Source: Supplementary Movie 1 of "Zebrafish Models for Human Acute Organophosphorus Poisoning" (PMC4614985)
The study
The authors expose zebrafish larvae to different concentrations of chlorpyrifos-oxon (CPO), an organophosphorus compound that inhibits acetylcholinesterase. They sort the larvae into mild, moderate and severe grades of poisoning (grades 1 to 3) and characterise each grade, from behaviour to tissues and gene expression.

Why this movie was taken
It documents the motor behaviour of grade 2 (moderate) larvae. Wild-type larvae were kept in water with 1.5 µM CPO for 24 h (the supplement prints "1.5 M", apparently a lost µ; exposures in the paper usually run from 7 to 8 days post fertilization). The view is a single panel of transmitted light with no fluorescent marker. Three larvae are in the field, and no untreated control is identified. A thin dark rod, presumably the probe used for touching, is in the field in the last frame. The clock at bottom right runs from 0.77 to 29.95, presumably seconds, though no unit is printed. No scale is given.

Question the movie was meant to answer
How, if at all, do larvae exposed to this CPO concentration move, spontaneously and when touched?

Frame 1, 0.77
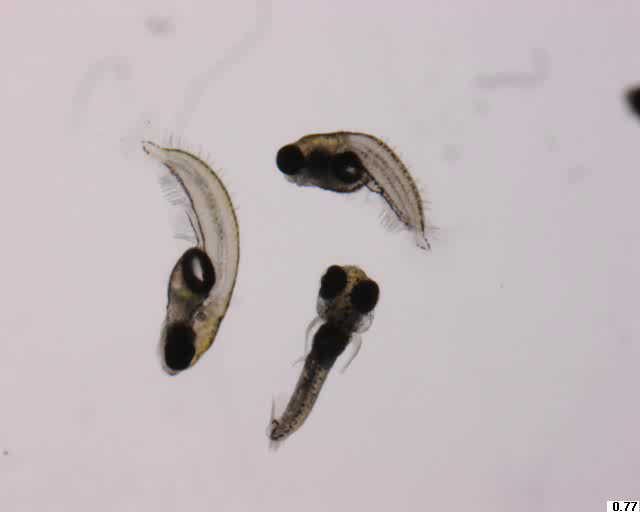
These zebrafish larvae swim using a cholinergic circuit. Touch excites sensory neurons, hindbrain and spinal neurons drive motor neurons, and acetylcholine released onto nicotinic receptors contracts the trunk muscle. Acetylcholinesterase normally clears the transmitter within milliseconds, so each side can relax as the other contracts. CPO phosphorylates the enzyme's active-site serine, which lets acetylcholine linger. Muscle is then first overdriven and may later fail as its receptors desensitise or its fibres are damaged. The film asks what movement survives 24 h of exposure, both spontaneous and touch-evoked.

Posture is already abnormal. Two larvae lie on their sides, their trunks arched toward the belly, the side of the gut and swim bladder. The third is seen from above with its pectoral fins held away from the body; its short-looking trunk may be bending out of view. Sustained contraction of trunk muscle could produce this arching, although muscle or axial damage could fix the same shape. The inflated swim bladders in the side-lying larvae make loss of buoyancy a poor explanation, so failed postural control is more likely. The trunks remain translucent, arguing against widespread opaque necrosis there. A single frame cannot distinguish paralysis from a pause between movements, and there is no untreated larva for comparison.

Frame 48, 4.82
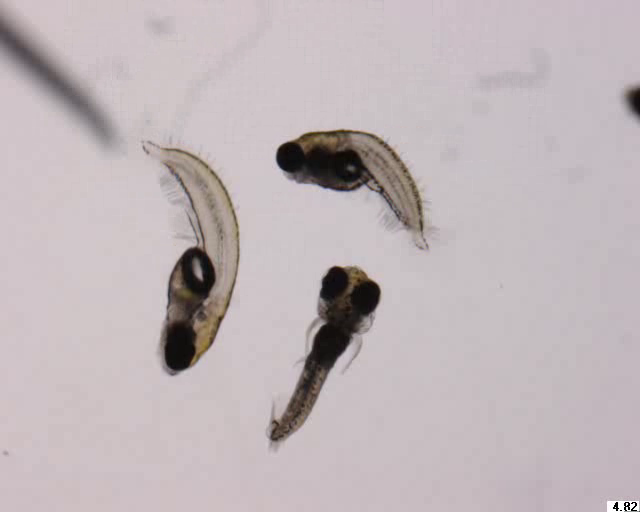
The larvae make no spontaneous swim over these four seconds, yet they are alive and not all their muscle is silent. In the left larva the belly wall between eye and swim bladder, where the heart lies, pulses about 1.7 times per second, and a similar rhythm shows at the upper larva's belly edge. Heart muscle paces itself and needs no motor nerve. The upper larva's throat also makes two quick movements, near 1.2 and 2.9, probably by jaw or gill-arch muscle, so some cranial motor output seems to survive. The trunks do not share it: the belly-ward arches hold, and the third larva's pectoral fins stay spread without beating. Healthy larvae of this age usually swim in short bouts separated by pauses of a second or so, though longer rests occur, so this stillness suggests reduced trunk output without proving paralysis. The unchanging arch fits tonic contraction or a structurally fixed trunk better than rhythmic left-right activity.

The probe now enters, passing out of focus near the upper larva's head and then approaching the tail tip of the left larva. Neither larva darts away. Contact is not evident, so the weak cues available, probably water motion and shadow, do not test the touch reflex.

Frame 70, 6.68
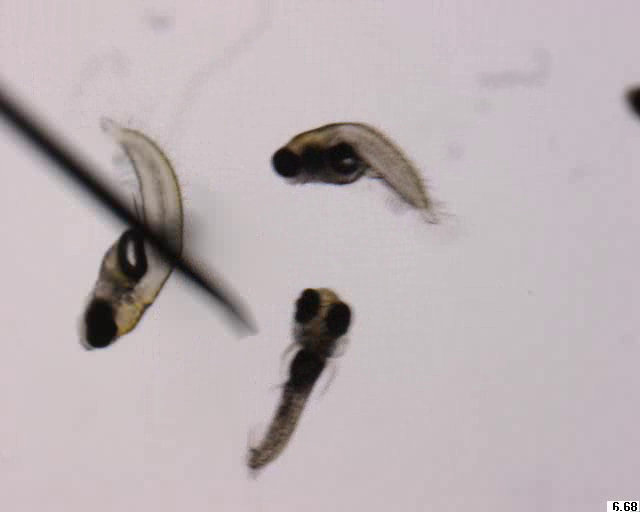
The larva seen from above does not mount an escape when the probe reaches its head. In healthy larvae, touch there excites trigeminal sensory neurons, which recruit the hindbrain Mauthner network; a C-bend follows within tens of milliseconds, then swimming. Here the tip sits against the head beside one eye and then over the area behind it, yet the trunk keeps its shape and the larva only shifts slightly. A brief twitch could fall between samples, but a normal escape would have carried it well away.

The left larva is displaced by about a third of its length, but sideways and belly-first, in the direction the probe sweeps, with its arch largely intact. It is probably being pushed or carried by water, not swimming. That the trunk keeps its bend suggests tonic contraction or a fixed deformity. Depolarised, desensitised or damaged muscle could explain the missing escape, as could sensory or central failure.

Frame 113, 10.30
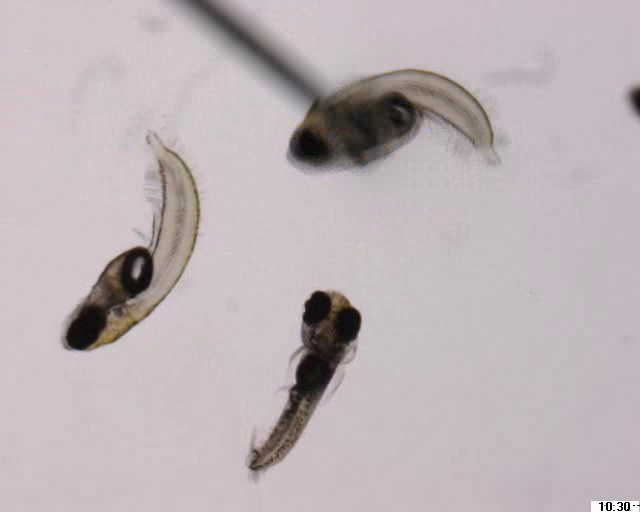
The two side-lying larvae still mount no visible escape, even as the probe works along their bodies. When the tip enters the water at the left larva's trunk near the vent, that larva rolls within about 0.1 to 0.2 s until both eyes show, its belly-ward arch kept. It then stays tilted for about 0.85 s, drifting only slightly, with neither a swim nor any righting. It regains full profile near 8.28, as the rod presses its tail and swings it toward the back. A roll both started and undone while the rod pushes is more likely passive tipping than an effort to right itself, which would need vestibular drive to trunk and fin muscle. The larva then stays still for nearly two seconds. A weak twitch is not excluded.

The upper larva stays put when the probe passes over its back. Later, with the tip at its head and back, it is shifted and tilted, its head leaving focus. Its trunk now looks longer and more arched, probably because it is seen more squarely from the side, not because muscle contracted further. The bend's persistence through handling favours stiff, tonically contracted or deformed trunks over limp ones. The third larva, untouched here, makes no swim.

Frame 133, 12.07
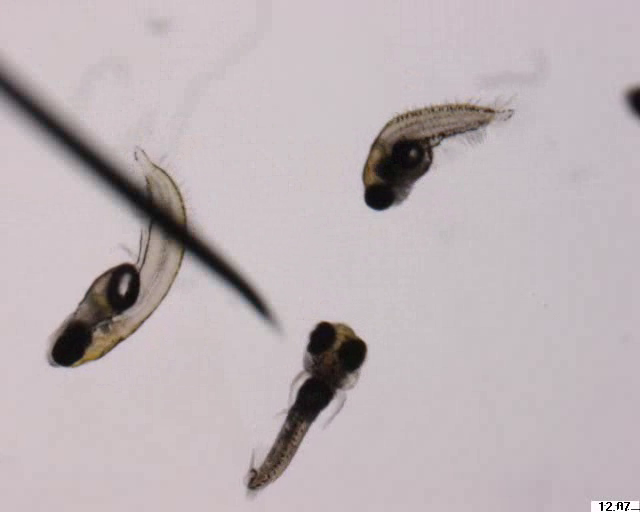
The upper larva still produces no visible escape, now to probing at two sites. The tip reaches its snout and eye, then its back behind the head. When the probe withdraws, the larva stays where it was, with no delayed swim. With the probe back against its dorsal trunk, the larva turns roughly 25° as a unit, its belly-ward bend nearly unchanged. That is probably a push, since an active turn would bend the trunk to one side, though a brief twitch could be missed.

Head touch acts through trigeminal neurons, and trunk touch through Rohon-Beard or dorsal root ganglion neurons. Silence to both makes loss of one sensory branch less likely and points toward a shared step, such as hindbrain command, the neuromuscular junction or muscle, although general sensory loss remains possible.

The other two larvae shift slightly the same way, the third tail-first, as passive drift would carry them. The probe then passes over the left larva's trunk, probably above the water because no mark shows where it would pierce the surface, so that larva's stillness is not a failed touch test.

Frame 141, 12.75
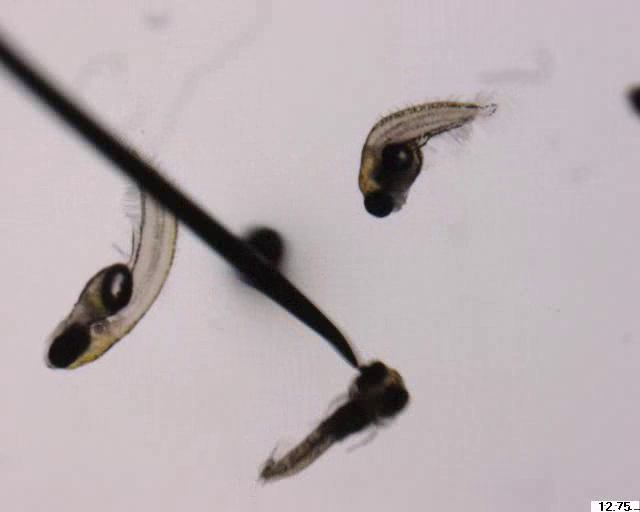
The third larva also fails to show an escape when its head is probed again. The tip, now in the water, lies by the eye and against the side of the head just behind it for about 0.25 s, and the larva barely shifts. A healthy Mauthner-driven C-bend would normally start within tens of milliseconds. Only later does the head move, by about 0.4 of a body length within roughly 0.15 s, as the trunk swings roughly 23° about a tail that moves much less. The movement follows the probe's advance, the tip stays at the eye, and the trunk remains nearly straight with the pectoral fins out, so this is probably a push, although a weak twitch could be missed.

Being shoved should also stimulate the inner ear and lateral line, which feed the same escape network, yet no swim follows. This modestly strengthens the case for a shared failure in hindbrain command, neuromuscular transmission or muscle. The side-lying larvae shift or tilt slightly, probably with the moving water.

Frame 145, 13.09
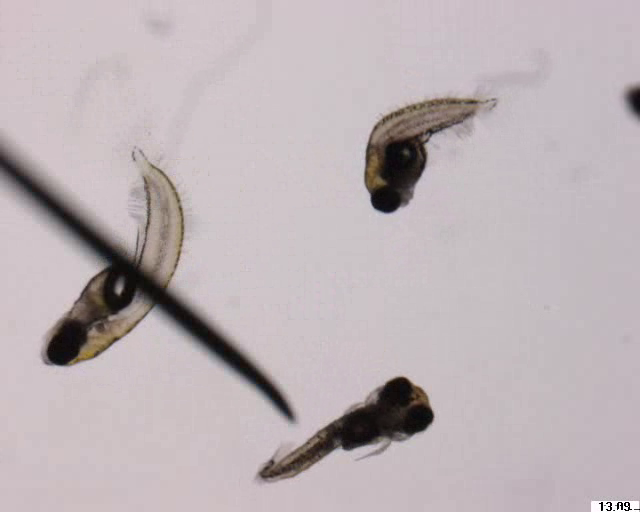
The third larva still shows no escape once the probe lifts off its head. Its head moves on by about a sixth of a body length, turning the body roughly 10° about a tail tip that hardly moves. Most of that travel comes in the first 0.1 to 0.2 s, then fades to a stop. No C-bend or tail beat is visible, so this is probably the end of the push, with viscous drag stopping the body. A touch-evoked swim would be driven by the tail. A weak twitch between samples remains possible.

The larva also looks longer and straighter from above, probably because its body is levelling out, though slight elastic unbending could contribute. That shape change alone does not show muscle activity. The pectoral fins stay out without visible beating.

The side-lying larvae keep their arches and shift only slightly. The probe ends beside the third larva's rear trunk and over the left larva's swim bladder region, again without visible response, but contact is not clear.

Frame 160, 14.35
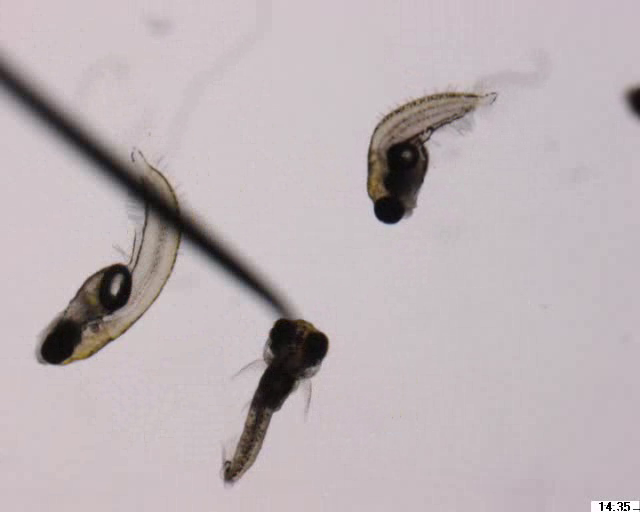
The third larva reveals the same belly-ward arch as the other two, and its trunk probing still produces no clear escape swim. The rod first hangs over the rear trunk, probably above the water, without effect. Once it breaks the surface at 13.38, the larva is rolled onto its side within about 0.1 s, sharply bent around the rod. The bend's convex edge is probably the back, so this looks like the arch previously hidden from above, which would explain the short-looking trunk. The rod may have deepened it. That onset is fast enough for a reflex, but a C-bend would curve the body left or right, which is less likely here though not excluded.

As the probe withdraws, the larva returns to a back-up view, turned roughly 30°, its head displaced the way the rod withdrew. That suggests dragging. Its head then levels within about 0.3 s without visible tail beats. Passive recoil could do this, as could residual vestibular-driven fin or trunk control, so posture may be less impaired here than in its side-lying neighbours. No delayed swim follows. The probe's return over the head is probably still above the water, so it tests nothing yet.

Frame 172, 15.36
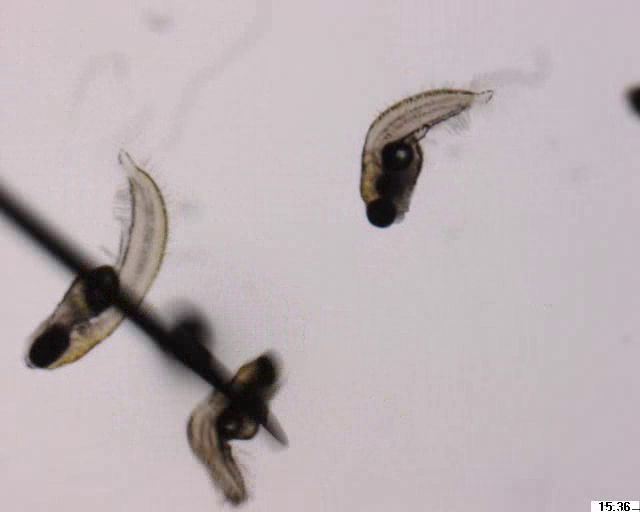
The third larva makes no visible escape to a brief head touch. For most of these 0.9 s the probe probably hangs above the water over the snout and eye, so the stillness then says little. The real test lasts only about 0.2 s: the tip pierces the surface at about 14.95, lies across one eye and then the other, and the head barely shifts while the trunk stays still. A healthy C-bend should start within that time. Repetition can habituate startle in healthy larvae, but this larva also failed at the first head probing, so habituation is a weak explanation.

Within the last 0.17 s the larva goes from back-up to side-lying, as the rod re-enters the water across its head and front trunk. That is fast enough for a reflex, but the inflated swim bladder now sits inside the curve, so the bend is toward the belly, as suspected earlier. A Mauthner C-bend would curve left or right. The rod probably tipped an already arched body, perhaps flexing it further, though a twitch could be hidden. All three larvae thus share the arch, consistent with tonic contraction or fixed deformity. The neighbours drift slightly, their bends unchanged.

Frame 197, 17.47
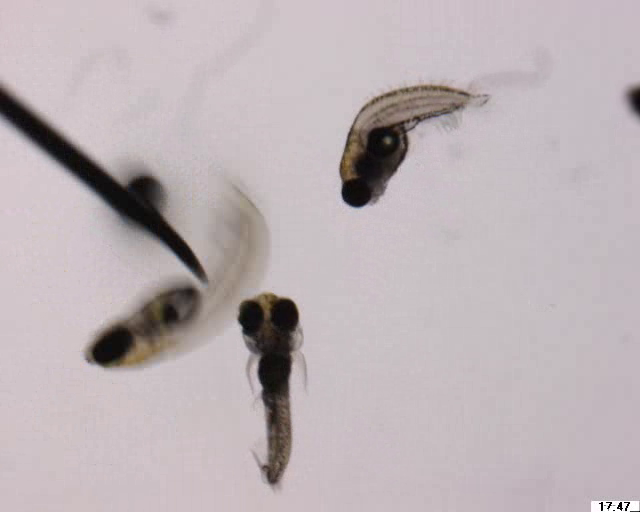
The third larva rights itself again once the probe lifts, which strengthens the case for some surviving postural control. It rolls from its side to a partly back-up view within about 0.3 s and is almost level by 0.7 s. In healthy larvae the roll-righting reflex is a slight vestibular body bend near the swim bladder that sets buoyancy against gravity (PMC10006170). No fin or tail beats are visible here, and a fixed arch could act as a keel and tip the larva upright passively. When the rod next enters the water, over the trunk and then beside the tail, the larva is swept sideways by roughly a quarter of its length with its trunk hardly bent, then stops level with pectoral fins out. No swim follows, so this was probably a push.

The left larva stays still until the rod enters the water at its gut and trunk near 17.4; within about 0.2 s it shifts by about a quarter of a body length, tail end farther than head. It moves backward and toward its back, along the probe's push, with its arch kept, so it is probably shoved. Its blurred trunk, moving fast or tilted out of focus, could hide a weak tail flick.

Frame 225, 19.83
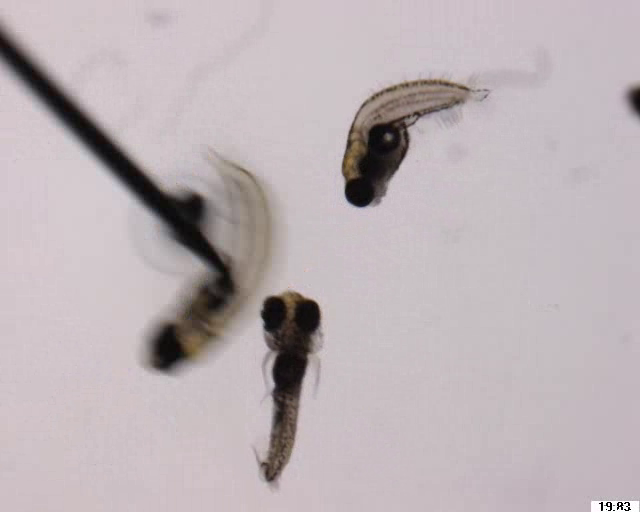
The left larva is moved around the probe as a stiff, arched unit and still shows no clear escape. After the earlier shove it settles with its trunk back in focus and its arch kept, having darted nowhere, which weakens the tail-flick reading of that blur. As the rod then comes across its tail, the body turns roughly 45° about a head that hardly moves, mostly within 0.3 s, and rolls enough to show both eyes. The tail swings belly-ward, opposite to the previous push, so an active flick is possible. However, the rod lay across the tail and the bend is similar once it lifts, making dragging more likely.

Freed of the rod, the larva stays still and tilted for at least 0.3 s, without the righting seen in the third larva. Renewed pressing at its swim bladder region shifts it toward its back again, though blur could mask a twitch. The third larva's head drifts the same way without tail beats, probably carried by water or its neighbour. The upper larva remains in place.

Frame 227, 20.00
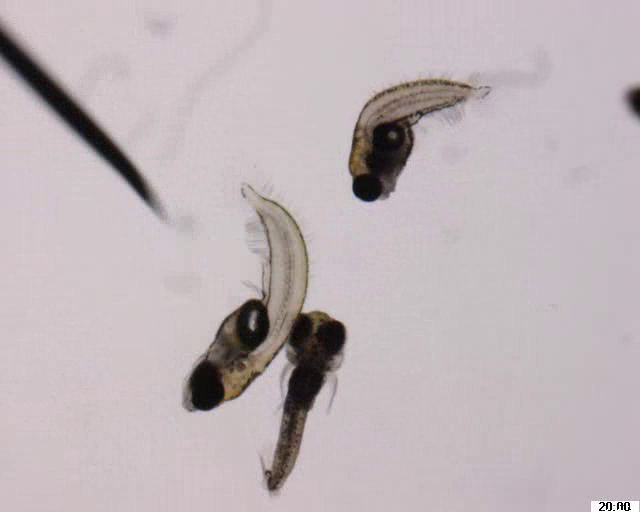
The left larva is still carried along as a rigid arched body, with no clear escape response to the renewed pressing. Over about 0.17 s it shifts toward its back by roughly a fifth of its length, head and tail together. Most of that travel comes in the first 0.1 s, while the rod is still close to the swim bladder, and it slows as the rod lifts away. A self-powered swim should instead bend the trunk and continue after release. The trunk returns to focus side-lying and still arched belly-ward, so tilt probably explains much of its blur, though a brief twitch could be hidden.

The left larva's back now lies against or over the third larva's head, which swings away about an almost still tail. The third larva shows no C-bend or tail beat, so it is probably nudged by its neighbour or by displaced water, although contact is unproven because they may lie at different depths. The upper larva's head shifts slightly, its arch unchanged.

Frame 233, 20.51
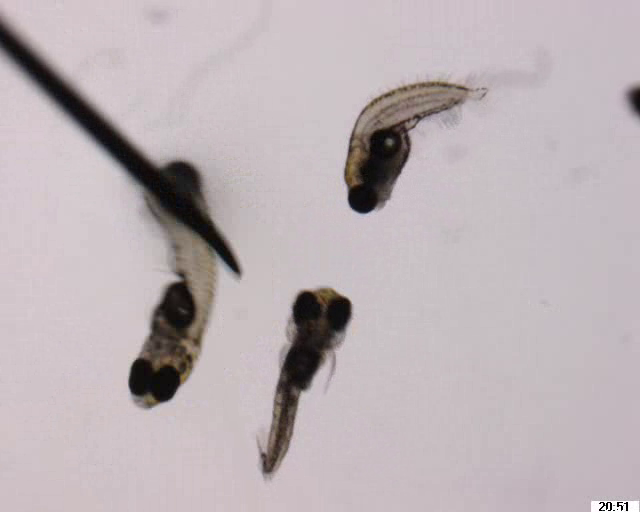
The left larva still gives no clear escape swim to another probe of its tail and trunk. Released from the last push, it lies still for about 0.3 s, and stays still as the rod comes over its tail, though the rod is then probably above the water and the stillness is not a failed touch test. Once the rod enters the water, the larva moves belly-ward by roughly a fifth of its length within about 0.2 s, following the rod, and rolls until both eyes show, so dragging is probable.

Its trunk now looks straighter, the tail end partly hidden by the rod and the dark mark where it pierces the surface. The roll has probably turned the belly-ward arch toward the line of sight, as in the third larva's back-up view, rather than relaxed the muscle. A reflex twitch is not excluded: in a side-lying larva a left-right bend would carry the tail toward or away from the viewer, so the lack of an in-plane trunk bend cannot rule it out.

The third larva's head drifts slightly without visible tail beats, and the upper larva keeps its arch; both shifts are probably passive.

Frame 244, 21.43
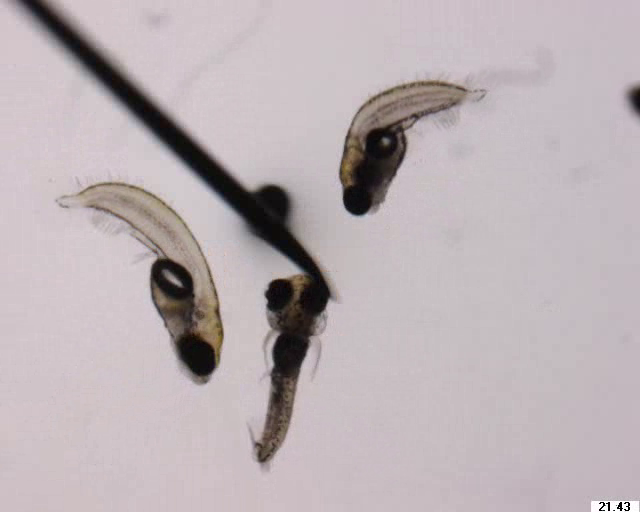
The left larva falls back onto its side once the probe releases it, still without swimming. Within about 0.17 s its trunk reappears, already arched belly-ward, and the two eyes then merge into one profile over roughly 0.75 s. This fast recoil followed by a slow roll, without tail beats, suggests passive settling around a stiff trunk. It supports rotation, not muscle relaxation, as the reason the trunk looked straighter, although an early twitch could be missed. Unlike the third larva, it settles on its side, so righting control may be weaker or its balance different.

The third larva's head drifts slightly, pectoral fins out, while the rod waits beside it, probably above the water. The rod enters only near 21.35 and has just reached the eye, with no C-bend yet, but a failed response cannot be judged until later.

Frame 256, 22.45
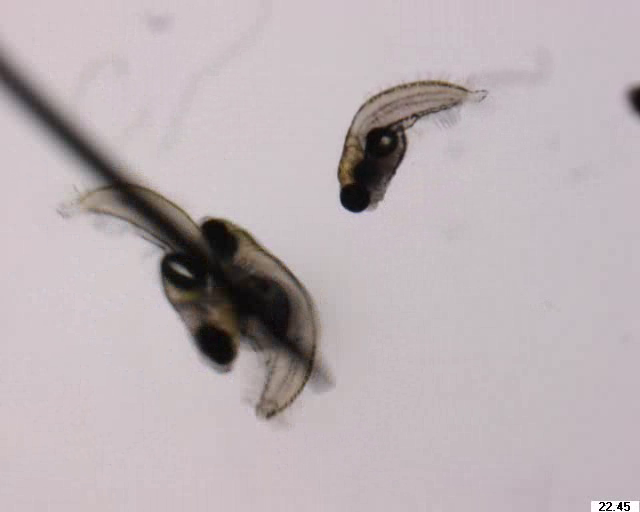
The third larva fails the head-touch test that was left open in the last note. As the rod comes off its eye, the head swings away by about a sixth of a body length while the trunk stays almost straight. The larva then holds nearly still, back up with pectoral fins out, for over 0.6 s. A healthy escape would add a C-bend and swimming; this looks like a nudge, though a brief twitch could be missed.

Its trunk is then swept, and within about 0.17 s it lies on its side with the belly-ward arch exposed. Head and tail shift toward the left larva while mid-trunk moves with the rod, as expected when a rigid arch is tipped over. The eye-to-tail distance changes little, so the roll probably reveals the existing bend rather than a new contraction, although a reflex cannot be excluded at this speed.

The left larva shifts and tilts slightly beneath the rod, with contact uncertain; the upper larva, untouched, stays still.

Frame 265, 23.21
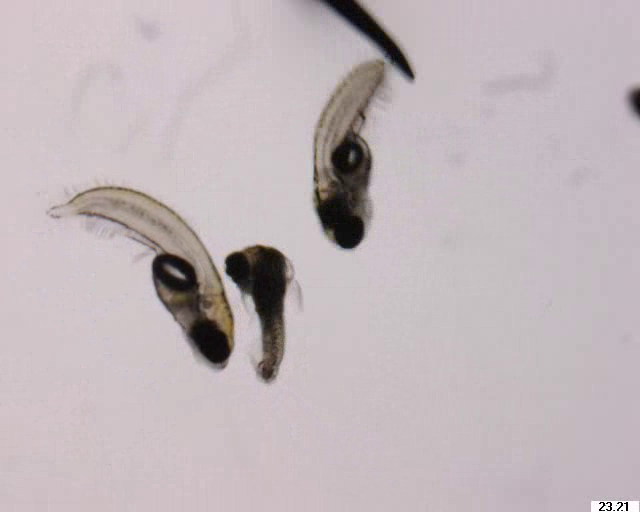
The third larva rights itself for a third time, so this recovery is reproducible. Freed of the rod, it stays arched on its side at 22.70, showing that the rod was not holding the bend. It then rolls progressively until its back is nearly up by 23.21, pectoral fins out and head still tilted. No tail beats are visible, so either passive keel-like tipping or residual vestibular drive to trunk and fins could explain it. The left larva stays side-lying and merely drifts.

The upper larva gives the most ambiguous touch result so far. It lies still as the rod reaches its tail, then within about 0.17 s turns roughly 40° toward its back, rolls enough to show both eyes and shifts its head away. The tail tip ends about twice as far from its start as the rod tip does, so a reflex flick is possible, perhaps through surviving trunk sensory neurons and spinal circuits. However, the body turns largely as a unit, and a sideways sweep by the rod could fling it; continued swimming would favour an active response.

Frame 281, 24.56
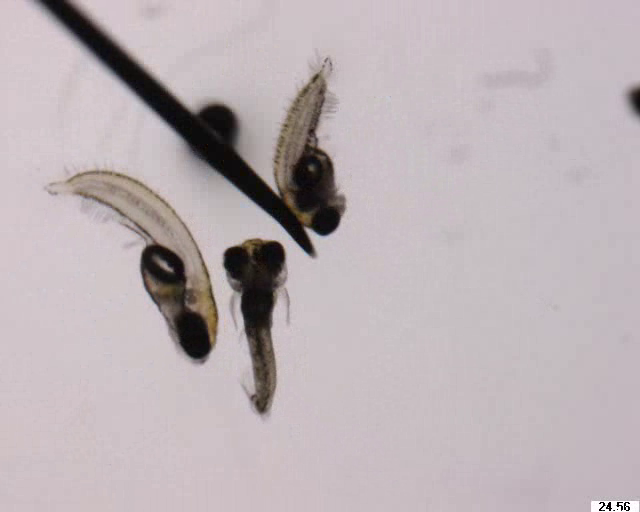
The upper larva does not follow its ambiguous tail movement with swimming, which weakens the reflex-flick reading. Within 0.25 s it rolls back onto its side, almost in place and still arched. A complete touch response would normally continue as tail beats; a single aborted twitch remains possible. When the rod returns over its tail, the larva shifts by about a tenth of its length in the rod's direction, then stays put for nearly 0.4 s after the rod lifts away, so this was probably a drag or water push. Its back turns slightly toward view without tail beats, perhaps passive settling or weak postural drive. At the end the rod, apparently in the water, lies along its nape and head; the body tilts slightly further, but this touch cannot yet be judged.

The third larva completes its righting, with eyes level by 23.92, pectoral fins out and no visible beats. Its trunk looks longer from above, probably because its body is pitching level rather than its muscle relaxing. The left larva keeps its side-lying arch and only drifts.

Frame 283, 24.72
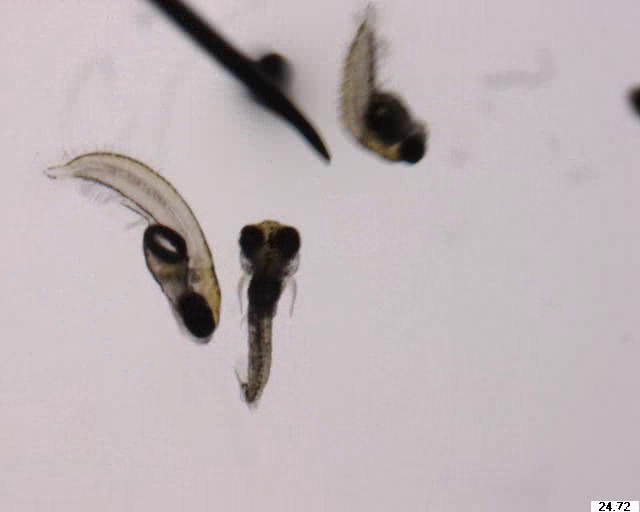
The upper larva is displaced rapidly from the head touch left unresolved at 24.56, but this is more likely a shove than an escape swim. Within 0.16 s its head travels about two-thirds of a body length and its tail roughly 0.4, turning the body by about 15-20°. The larva moves belly-ward and partly tail-first, roughly perpendicular to the rod that lay along its nape, whereas a tail-driven swim should carry it headfirst.

One detail keeps an active response possible: in the second half of the interval the rod slows, yet the larva keeps nearly the same pace and a gap opens. Entrained water or a flick from the rod could do this, as could a brief reflex contraction driven through surviving trigeminal and hindbrain pathways. The larva is now out of focus, which could hide a left-right bend, so continued movement is the next test.

The other two larvae shift slightly in the rod's direction without visible tail beats, consistent with dragged water.

